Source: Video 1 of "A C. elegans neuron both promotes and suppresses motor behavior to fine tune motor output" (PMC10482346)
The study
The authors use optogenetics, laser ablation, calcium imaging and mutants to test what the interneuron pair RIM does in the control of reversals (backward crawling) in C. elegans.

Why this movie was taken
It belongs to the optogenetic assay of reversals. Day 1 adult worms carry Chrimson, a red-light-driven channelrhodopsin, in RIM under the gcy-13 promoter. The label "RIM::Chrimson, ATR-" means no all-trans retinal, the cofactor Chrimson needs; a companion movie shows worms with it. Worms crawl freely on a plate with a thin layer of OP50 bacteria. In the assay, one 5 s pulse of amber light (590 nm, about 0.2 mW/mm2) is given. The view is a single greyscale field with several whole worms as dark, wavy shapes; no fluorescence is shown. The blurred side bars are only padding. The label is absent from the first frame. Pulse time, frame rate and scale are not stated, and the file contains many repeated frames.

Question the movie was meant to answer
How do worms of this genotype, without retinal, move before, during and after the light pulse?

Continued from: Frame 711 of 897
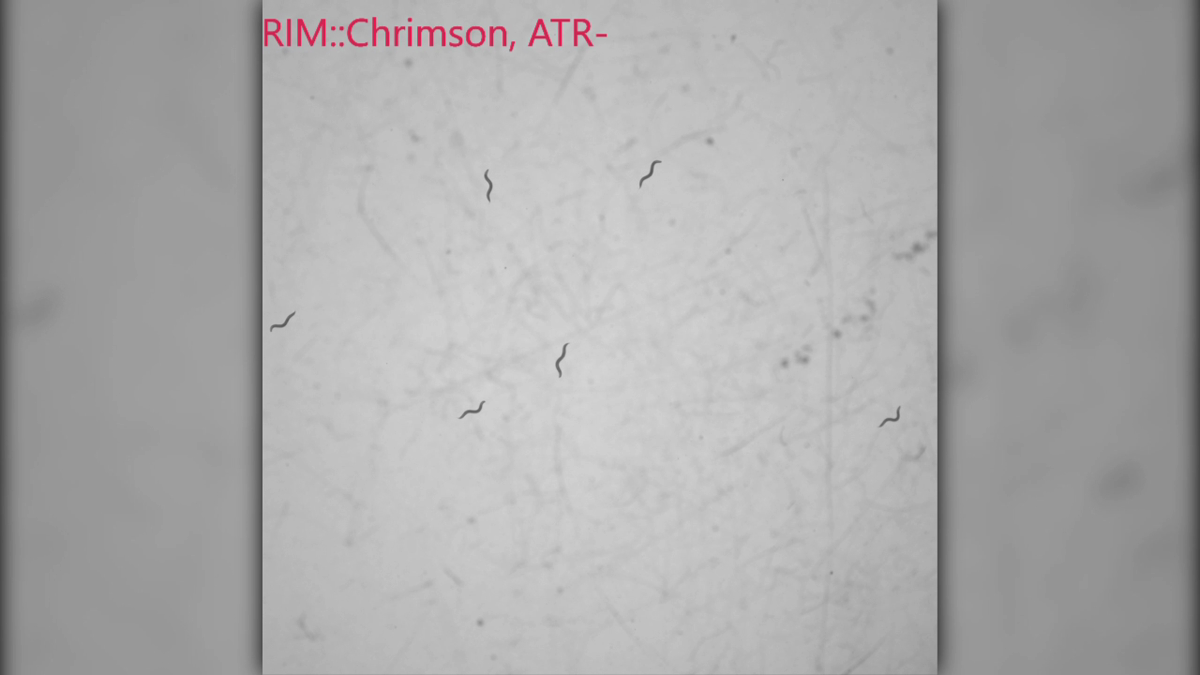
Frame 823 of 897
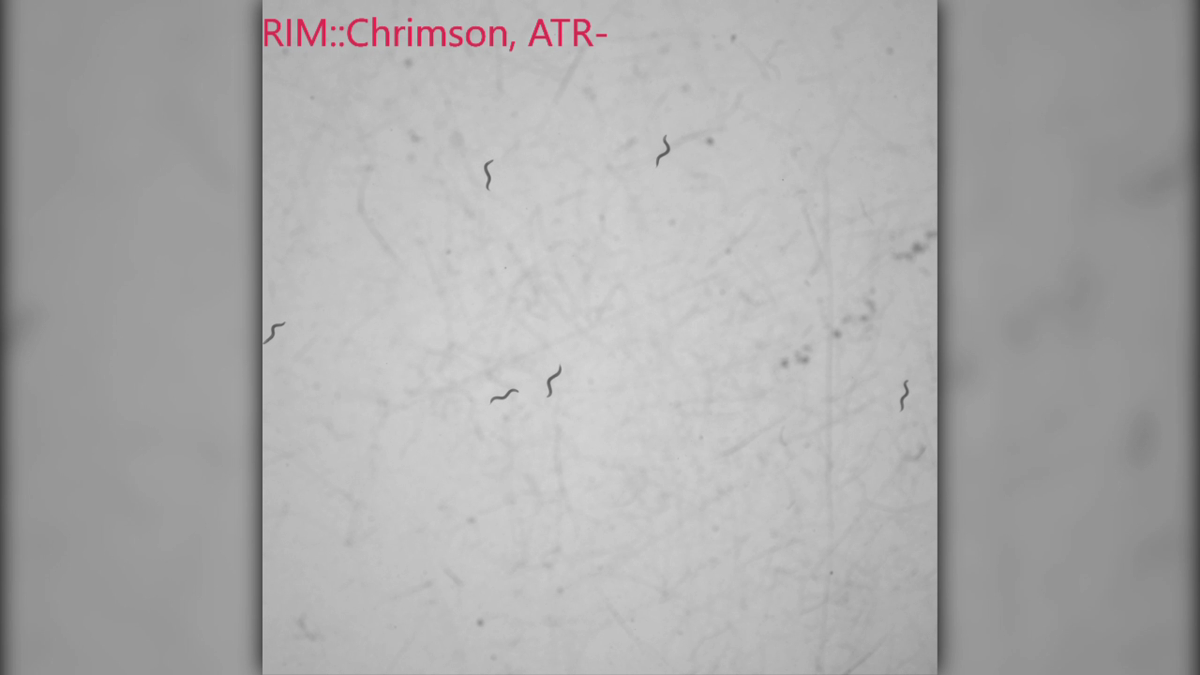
Five worms are still in their forward run late after the probable light-off, but the outer-edge worm begins a short reversal near frame 800. Its head has just reached the limit of the recorded area when its advance stops; its body then slides backward along its own track by roughly 0.2 body lengths by the end of the interval, leaving it with a net gain of only about 0.4. It comes some 10 seconds after the light, so it is probably a spontaneous burst of AVA and A-type drive. A stimulus just outside the view cannot be excluded.

The lowest worm covers about a body length, while the middle worm, the isolated worm and the faster of the two uppermost worms each gain roughly three-quarters. The slower uppermost worm again gains only about a third while its leading end swings from side to side. Its head motor circuit therefore keeps cycling as its body gains little ground, probably slow feeding-type travel. The isolated worm steers onto a steeper heading while advancing, with no retreat first. The lowest and middle worms converge to about a body length apart without touching, so this does not yet test touch-evoked withdrawal.

The worms still show no shared delayed response, as expected if RIM was barely driven without retinal, although RIM activity is unmeasured.

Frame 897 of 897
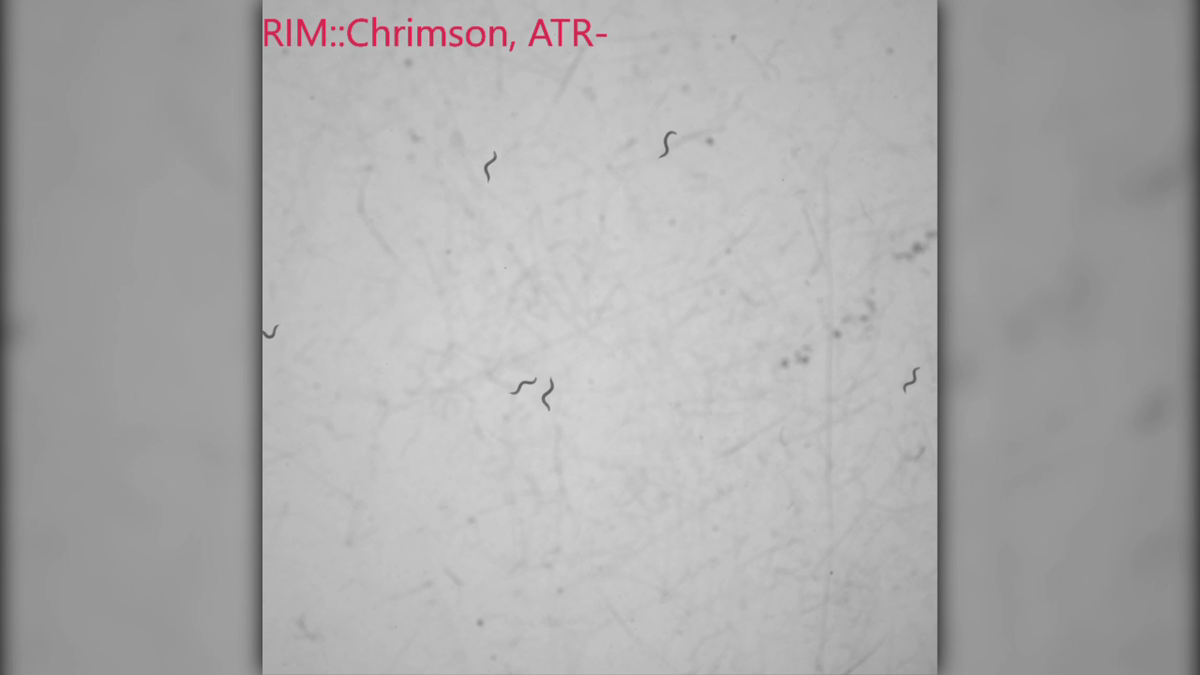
The worms finish the movie in the forward state. The outer-edge worm completes its short reversal by about frame 840, then swings its leading end into a deep bend and moves forward again, carrying its head out of view. Its retreat thus ends in the reversal-turn-forward sequence typical of spontaneous reorientation. No other worm backs up. The lowest worm gains about two-thirds of a body length, and the isolated and middle worms about half, close to their earlier pace. Both uppermost worms gain only about a quarter while their leading ends swing, so the faster one has slowed without backing up, probably a drift into feeding-type travel.

The lowest worm closes on the middle one to a little under half a body length, yet neither withdraws. They do not touch, so touch-evoked AVA recruitment remains untested for this pair.

Across the movie, forward crawling dominates, no worm reverses during the probable pulse, and two make single short reversals at unrelated times after it. This fits Chrimson without retinal barely driving RIM, and amber light alone not evoking reversals. With six worms, one inferred pulse and no RIM recording, only comparison with retinal-fed worms can show what RIM activation does.

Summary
Crawling worms pass alternating dorsal and ventral contractions along the body. In other work, AVB and B-type motor neurons drive this wave forward, and AVA and A-type neurons drive reversal, with RIM coupled to the reversal side by gap junctions and also releasing glutamate and tyramine [PMC8570696]. Here, Chrimson probably lacks the retinal it needs to depolarize RIM.

From frame 1 to 315 most of the six worms run steadily, about 0.7 to 1.2 body lengths per 114 frames, with the wave changing along their bodies; one creeps at about half a body length. Two meet head to head near frame 85, slide past each other and separate by about frame 265. The field brightens at about frame 320 and dims at about 481, probably the pulse; if that is 5 s, the movie plays at roughly 32 frames per second. No worm slows, stops or backs up during it. Afterwards, the upper of the two that met backs up by about 0.3 body lengths (frames 495 to 550) and resumes forward crawling, and the outer-edge worm makes a similar, slightly shorter reversal near the limit of the view (800 to 840). Another worm curves through about a right angle without backing up (483 to 597). The others run on to frame 897.

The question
Worms of this genotype without retinal keep up sustained forward crawling before and during the light, with ordinary head swings and gradual steering, and pace in the pulse matches the baseline. After it they mostly run on, with two single short reversals in two of the six. The first starts about half a second after light-off, the second some 10 seconds after, so they are probably spontaneous, although a light-off effect in the first worm cannot be excluded.

The movie answers the question well for the pulse itself: every worm keeps sliding forward throughout. The companion movie of retinal-fed worms shows what a response looks like: at least five of six back up during the bright phase, four of them within a fraction of a second of onset. Limits are that pulse timing is inferred from brightness, heads are identified only by the slightly finer trailing end, and only six worms are seen. RIM activity is not recorded, so the claim that it stays undriven is inferred.

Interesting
First, two worms meet leading end to leading end (about frame 85) and pass flank to flank without withdrawal or slowing. The touch may have been too glancing to recruit AVA, or sensory neurons may discount soft contact with another worm. I am sure they passed, but the reason is a guess. High-magnification tracking of encounters in wild-type and touch-defective worms would test this.

Second, worms here change heading in two ways after the light. One redirects by about a right angle while moving forward (483 to 597), probably through biased head and neck bending. Another changes course by only about 20 degrees although it reverses first (495 to 600). So a large reorientation may not need the reversal circuit, and a short reversal need not produce one. I am sure of both events, less of their causes. Head-bend tracking after AVA or RIM ablation, with calcium imaging of head motor neurons, would test it.

Third, worms on one lawn differ in pace, more than twofold here, and the slow one keeps swinging its leading end. This may be feeding-type dwelling, with head movement partly independent of travel. The difference is clear, its meaning speculative. Longer tracking with pharyngeal pumping, in serotonin, PDF and dopamine mutants, would test it.

